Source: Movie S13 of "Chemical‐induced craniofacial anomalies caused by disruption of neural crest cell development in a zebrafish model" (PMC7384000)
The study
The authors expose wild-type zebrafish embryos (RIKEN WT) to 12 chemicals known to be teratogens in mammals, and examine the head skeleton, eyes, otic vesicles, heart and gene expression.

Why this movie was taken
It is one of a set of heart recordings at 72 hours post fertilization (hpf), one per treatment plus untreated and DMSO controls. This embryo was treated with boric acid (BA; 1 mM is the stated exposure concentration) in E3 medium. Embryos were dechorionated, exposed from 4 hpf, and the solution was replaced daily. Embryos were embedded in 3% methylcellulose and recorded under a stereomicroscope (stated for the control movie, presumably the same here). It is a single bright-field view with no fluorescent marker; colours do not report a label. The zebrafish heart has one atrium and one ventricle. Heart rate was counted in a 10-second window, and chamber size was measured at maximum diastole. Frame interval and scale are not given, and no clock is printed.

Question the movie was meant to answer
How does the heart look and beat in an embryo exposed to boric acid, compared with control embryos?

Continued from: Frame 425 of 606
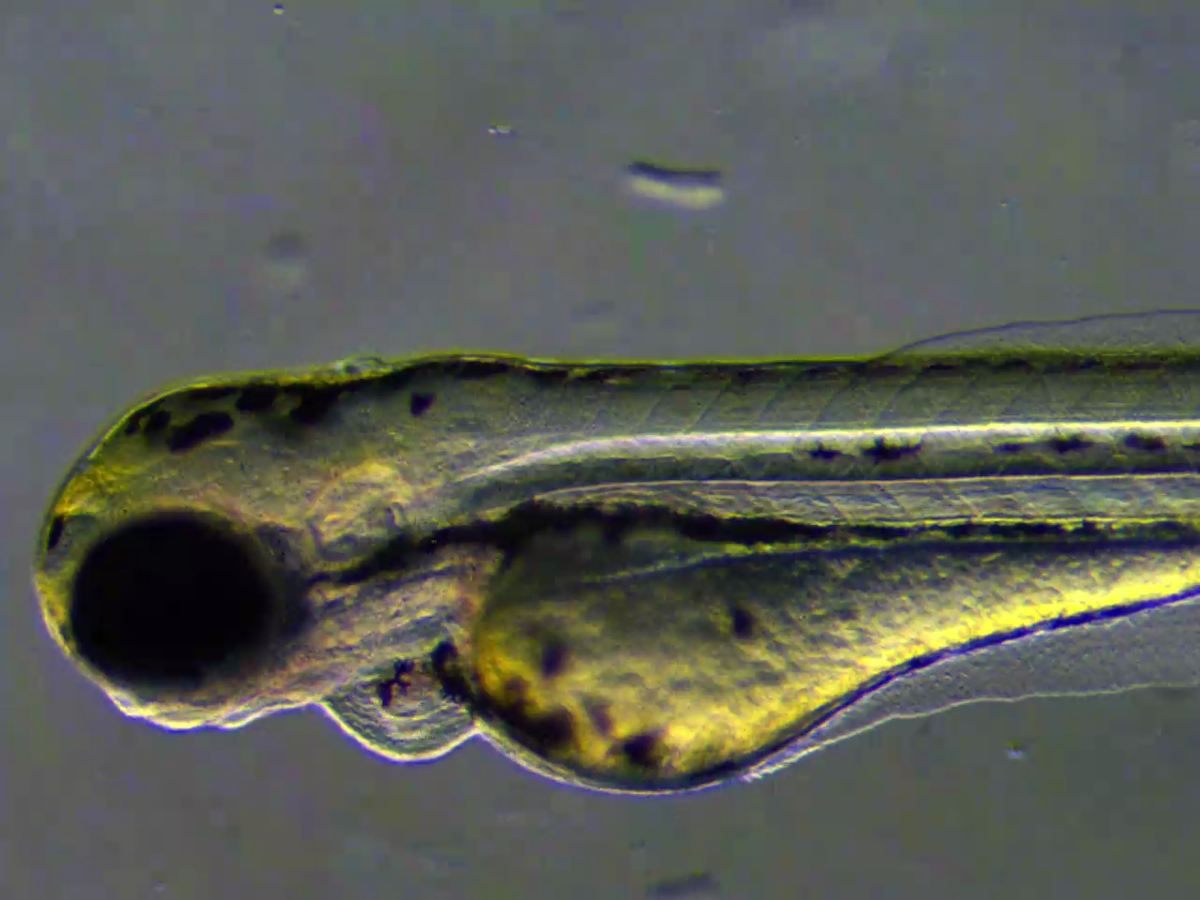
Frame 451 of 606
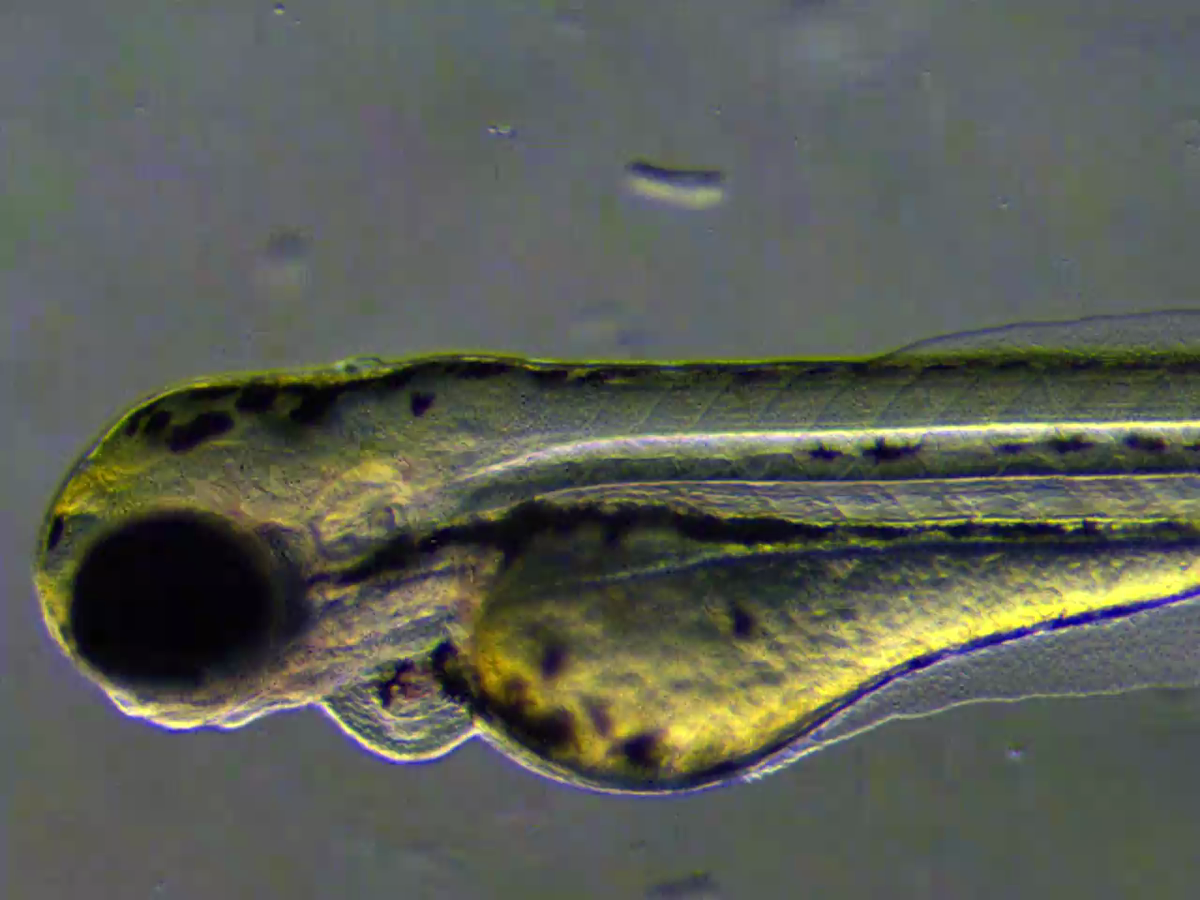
The heart completes another beat and returns to nearly the same phase, with the atrium probably refilling while the ventricle holds little visible blood. From the compact spot at frame 425, blood becomes more visible beside the melanophores by frame 434 and extends toward the belly-side wall by about frame 438, as expected when atrial contraction loads the ventricle. It has mostly gone by frames 442 to 447, probably through ventricular ejection. By frame 451 a reddish tint is back beside the melanophores, with curved wall outlines on its belly side.

Frame 451 falls slightly more than one 24-frame cycle after frame 425, and its tint is a little broader. That favours early atrial blood over a ventricular remnant at frame 425, though overlap keeps both possible. The load near frame 438 also arrives about when the rhythm predicts, so pacing remains steady under boric acid. The pericardial bulge is unchanged, and nothing here shows blood accumulating from beat to beat.

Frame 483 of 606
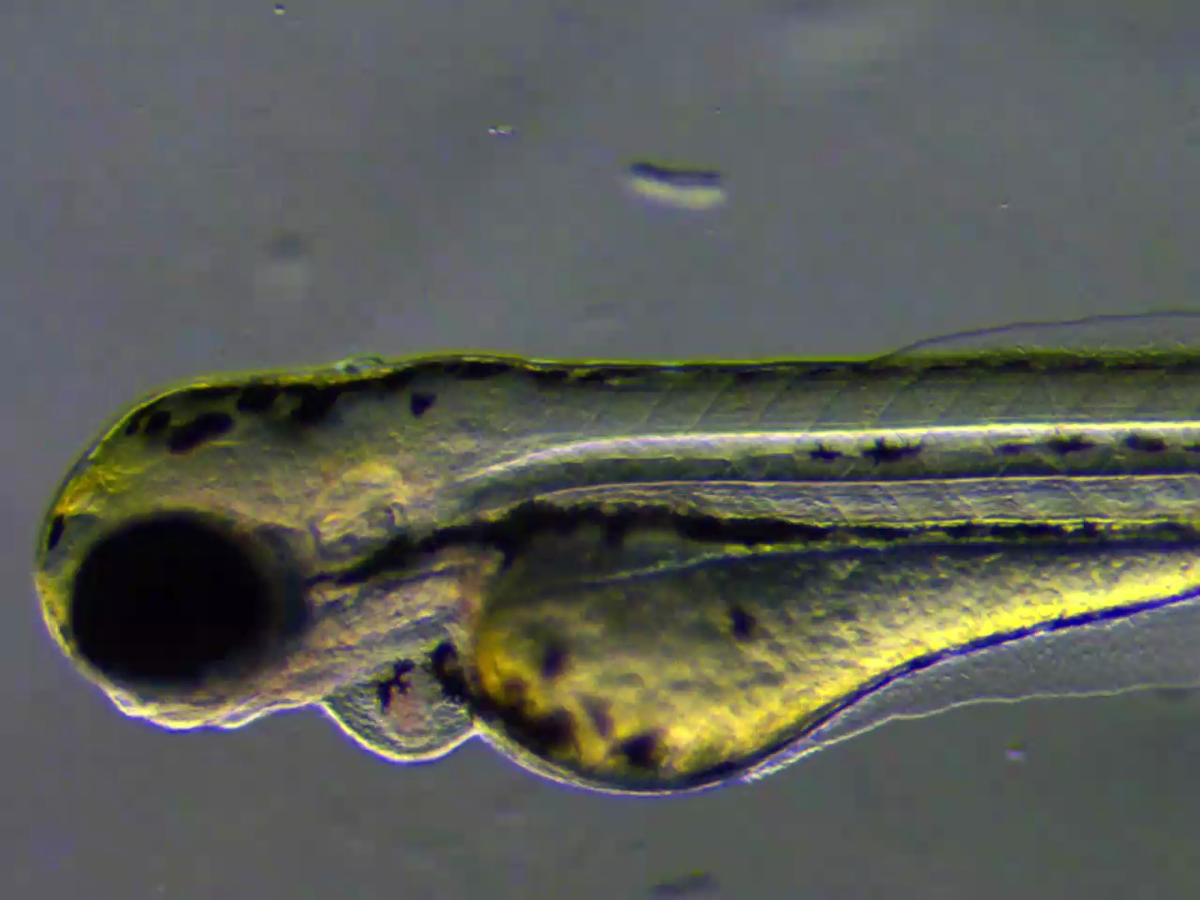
The heart completes another beat and is caught loading the next one, with the atrium probably pushing blood into the relaxed ventricle. The atrial tint of frame 451 gives way to blood beside and below the melanophores at frame 459, reaching toward the belly-side wall by about frame 462. It thins from frame 465 and is mostly gone by frames 468 to 471, probably through ventricular ejection. A tint then returns beside the melanophores, and by frame 483 blood again extends toward the belly side. The contrast between frames 451 and 483 supports two overlapping blood spaces: the tint lies among the melanophores in the first and mainly on their belly side in the second.

Fifteen cycles since frame 129 average just under 24 frames, with none missing. Pacemaking thus remains steady during boric acid exposure, while the pericardial outline stays unchanged; absolute rate and chamber size still need calibration.

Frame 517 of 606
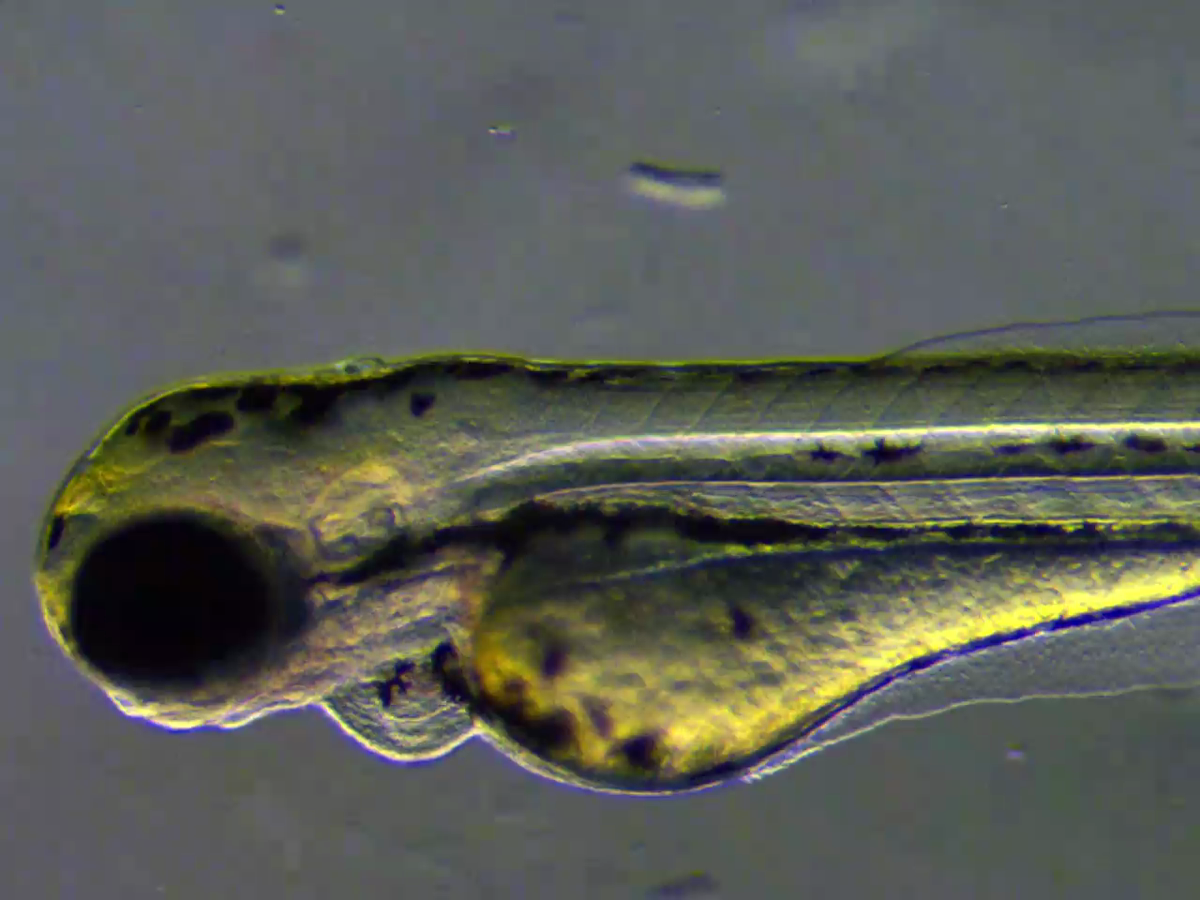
The heart completes another beat and ends just after ejection, with the ventricle nearly clear and the atrium probably starting to refill. The load at frame 483 leaves the belly-side region by about frame 491, and a small tint lies beside the melanophores at frames 493 to 496. The tint strengthens by frames 499 to 502, probably as venous return fills the atrium, and blood extends toward the belly-side wall by frames 505 to 508. Some of it is still there at frames 511 to 513 as the curved wall closes in, and it has mostly gone by frame 515. Atrial refilling is the slow phase, while ventricular loading and ejection each take only a few frames. At frame 517 nested curved walls stand out with almost no tint between them and only a faint one beside the melanophores.

This near-empty ventricle argues against a large fixed remnant, and so favours atrial blood as the source of the compact spots at frames 289 and 425.

The load arrives about 24 frames after the last, so pacing stays steady during boric acid exposure. The pericardial outline is unchanged.

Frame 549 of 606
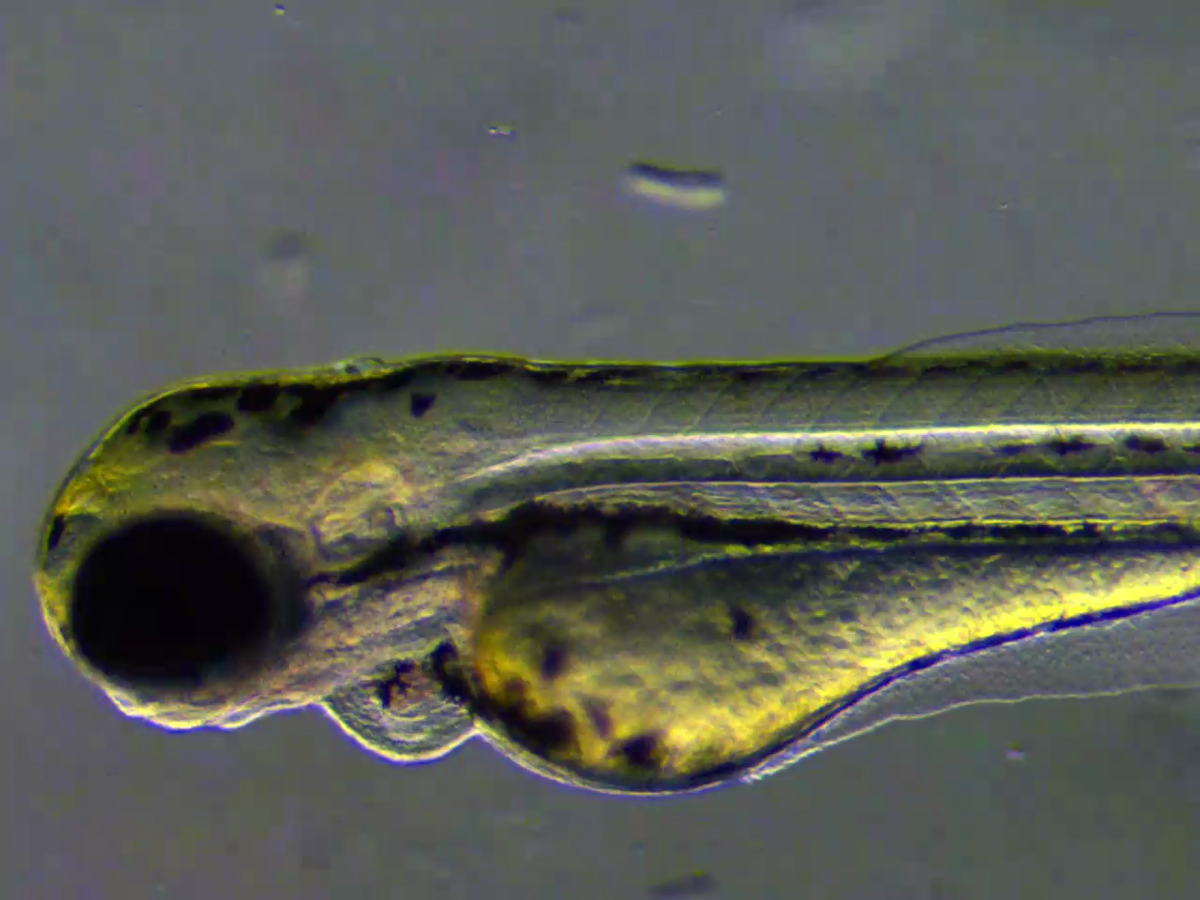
The heart completes another beat and ends with its atrium probably refilling ahead of the next contraction. From the near-empty state at frame 517, blood gathers beside the melanophores by frame 525 and is stronger at frame 528. It reaches toward the belly-side wall by frame 531, as expected when the atrium loads the ventricle, then thins at frame 534 and is mostly gone by frame 537, probably through ejection. Frames 540 to 543 show little blood, and by frame 549 a compact tint is back among the melanophores with the curved walls clear below it. Its return after clearing again favours atrial blood over a ventricular remnant.

Filling near frame 531 makes seventeen cycles since frame 129, still just under 24 frames each with none missed, so pacing stays steady during boric acid exposure. The trunk-vessel band still flickers without a clear link to the beat. The pericardial outline is unchanged.

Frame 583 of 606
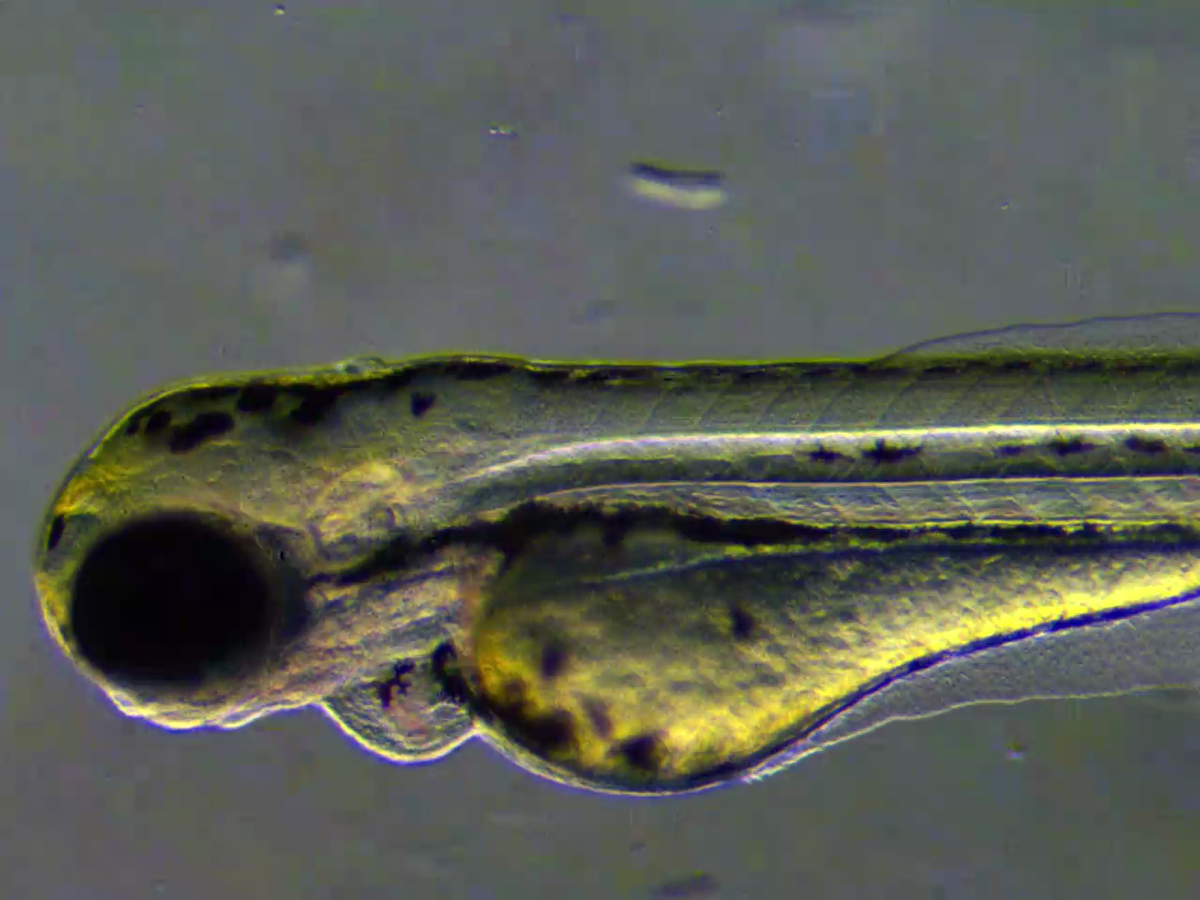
The heart completes another beat and ends with the ventricle probably loaded, just before or at the start of ejection. The atrial tint of frame 549 moves toward the belly side at frames 551 to 555, when the atrium probably contracts. This load is still visible at frames 557 to 559, thins at frames 561 to 563 as the nested wall outlines sharpen, and is nearly gone by frame 565. A tint then stays beside the melanophores to about frame 573, probably venous return filling the atrium. Blood spreads from there at frames 575 to 577, and by frames 579 to 583 it extends toward the belly-side wall and blurs the curved outlines there.

The two loads come about 24 frames apart, and nineteen cycles since frame 129 show no drift, so pacemaking stays steady during boric acid exposure. The pericardial outline is unchanged, and the absolute rate and chamber size still need calibration.

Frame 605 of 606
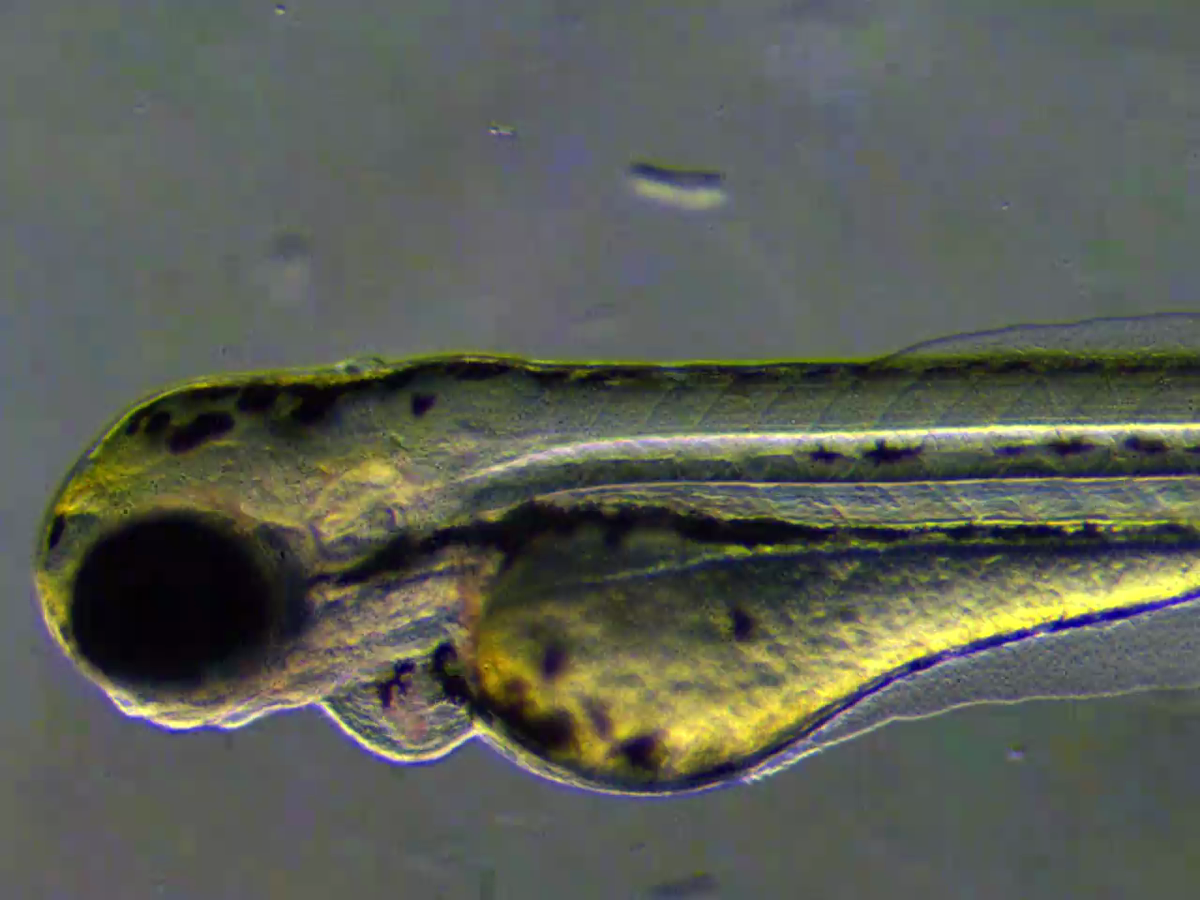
The heart completes a last beat and ends in almost the phase it held at frame 583, with the atrium having probably just loaded the ventricle again. The earlier load thins by frame 587, and by frame 590 the curved walls stand clear, probably after ventricular ejection. Blood then appears beside the melanophores at frames 594 to 598, probably as venous return fills the atrium, and extends toward the belly-side wall by frames 601 to 605.

That is 20 cycles since frame 129, just under 24 frames each, with no beat dropped. Across the movie, this boric acid-treated embryo shows a two-step, regular beat with repeated clearing of blood and no progressive pericardial swelling. Pacemaking, conduction and pumping are therefore working together, although subtle changes in looping, valve function or contractility could be missed. Control hearts take about 19 (untreated) and 21 (DMSO) frames per beat and lie in a shallower pericardial bulge. Boric acid may therefore slow the beat and mildly enlarge the pericardium, but one embryo with no printed frame interval or scale cannot establish either, or any change in chamber size.

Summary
Blood returns over the yolk to the atrium, which contracts and pushes it into the ventricle, and the ventricle ejects it toward the gill arches and aorta. In this boric acid-treated embryo, haemoglobin-tinted blood makes that sequence partly visible. It gathers beside the melanophores, probably in the atrium, then moves abruptly to the belly-side wall, probably the ventricle, and soon clears, leaving nested wall outlines. Frames 183 to 208 and 499 to 517 show it well. The two regions fill in opposite phase. After the load present at frame 1, another 25 ventricular loads follow from frame 33 to frame 601, every 22 to 26 frames (mean just under 24), with none missing. The one longer gap, near frames 9 to 33, is a recording stall also present in the control movies. I saw no drift, block or pooling, so pacemaking and atrium-to-ventricle conduction probably stay coupled. The pericardial bulge keeps its depth throughout. The band between notochord and yolk flickers more than neighbouring muscle, as in both controls, which supports continuing blood flow in the trunk vessels.

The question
The movie and its controls answer this partly. The exposed heart is regular and fills and clears each cycle, with no arrest or worsening swelling; frames 151 to 183, 199 to 234 and 587 to 605 show this best. Two features differ from the controls. First, the beat takes about 23.6 frames, against 18.7 in the untreated and 20.8 in the DMSO embryo. If all were recorded at one frame rate, this heart is about 21% slower than the untreated control and 12% slower than the DMSO one. Sixty frames per second is a guess, making the movie ten seconds long, like the counting window, and the rates about 152, 193 and 173 beats per minute. Thirty would halve them, further below the roughly 4 Hz reported for zebrafish larvae at 28 °C (PMC8771564). Second, the pericardial bulge is about twice as deep for its width, suggesting mild oedema or a heart lying further toward the belly. Looping and chamber size stay unclear behind melanophores and overlap. With one embryo per condition, and controls that differ from each other by about 10%, neither difference can be assigned to boric acid.

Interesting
First, the ventricular region stays largely clear while the atrium fills (frames 185 to 197), then loads within two to four frames. Ventricular filling may depend mostly on atrial contraction. The DMSO control shows a similar alternation, so this is probably normal for the age. I am moderately sure, since thin blood could go unseen. High-speed imaging with labelled myocardium and red cells would measure it.

Second, the trunk-vessel flicker shows no distinct peak at the heartbeat interval, although the heart shows one clearly. Venous flow, overlapping vessels, coarse sampling or compression, which recolours blocks of this band, could hide arterial pulses. I am fairly sure of flow but unsure about pulsing; tracking red cells separately in aorta and vein would resolve it.

Third, the lower face looks underdeveloped beside the controls. Their lower jaw forms a corner nearly level with the front of the eye, whereas here the outline slopes back beneath it (frames 1 and 605). The eye profile is also about 13% smaller than in the DMSO embryo and 21% smaller than in the untreated one, if magnification was equal. Together with the slower beat and deeper pericardium, this could mean a general developmental delay rather than separate heart and jaw defects, though view angle may contribute. My confidence is low to moderate; cartilage staining and stage-matched controls, repeated at later ages, would distinguish delay from malformation.

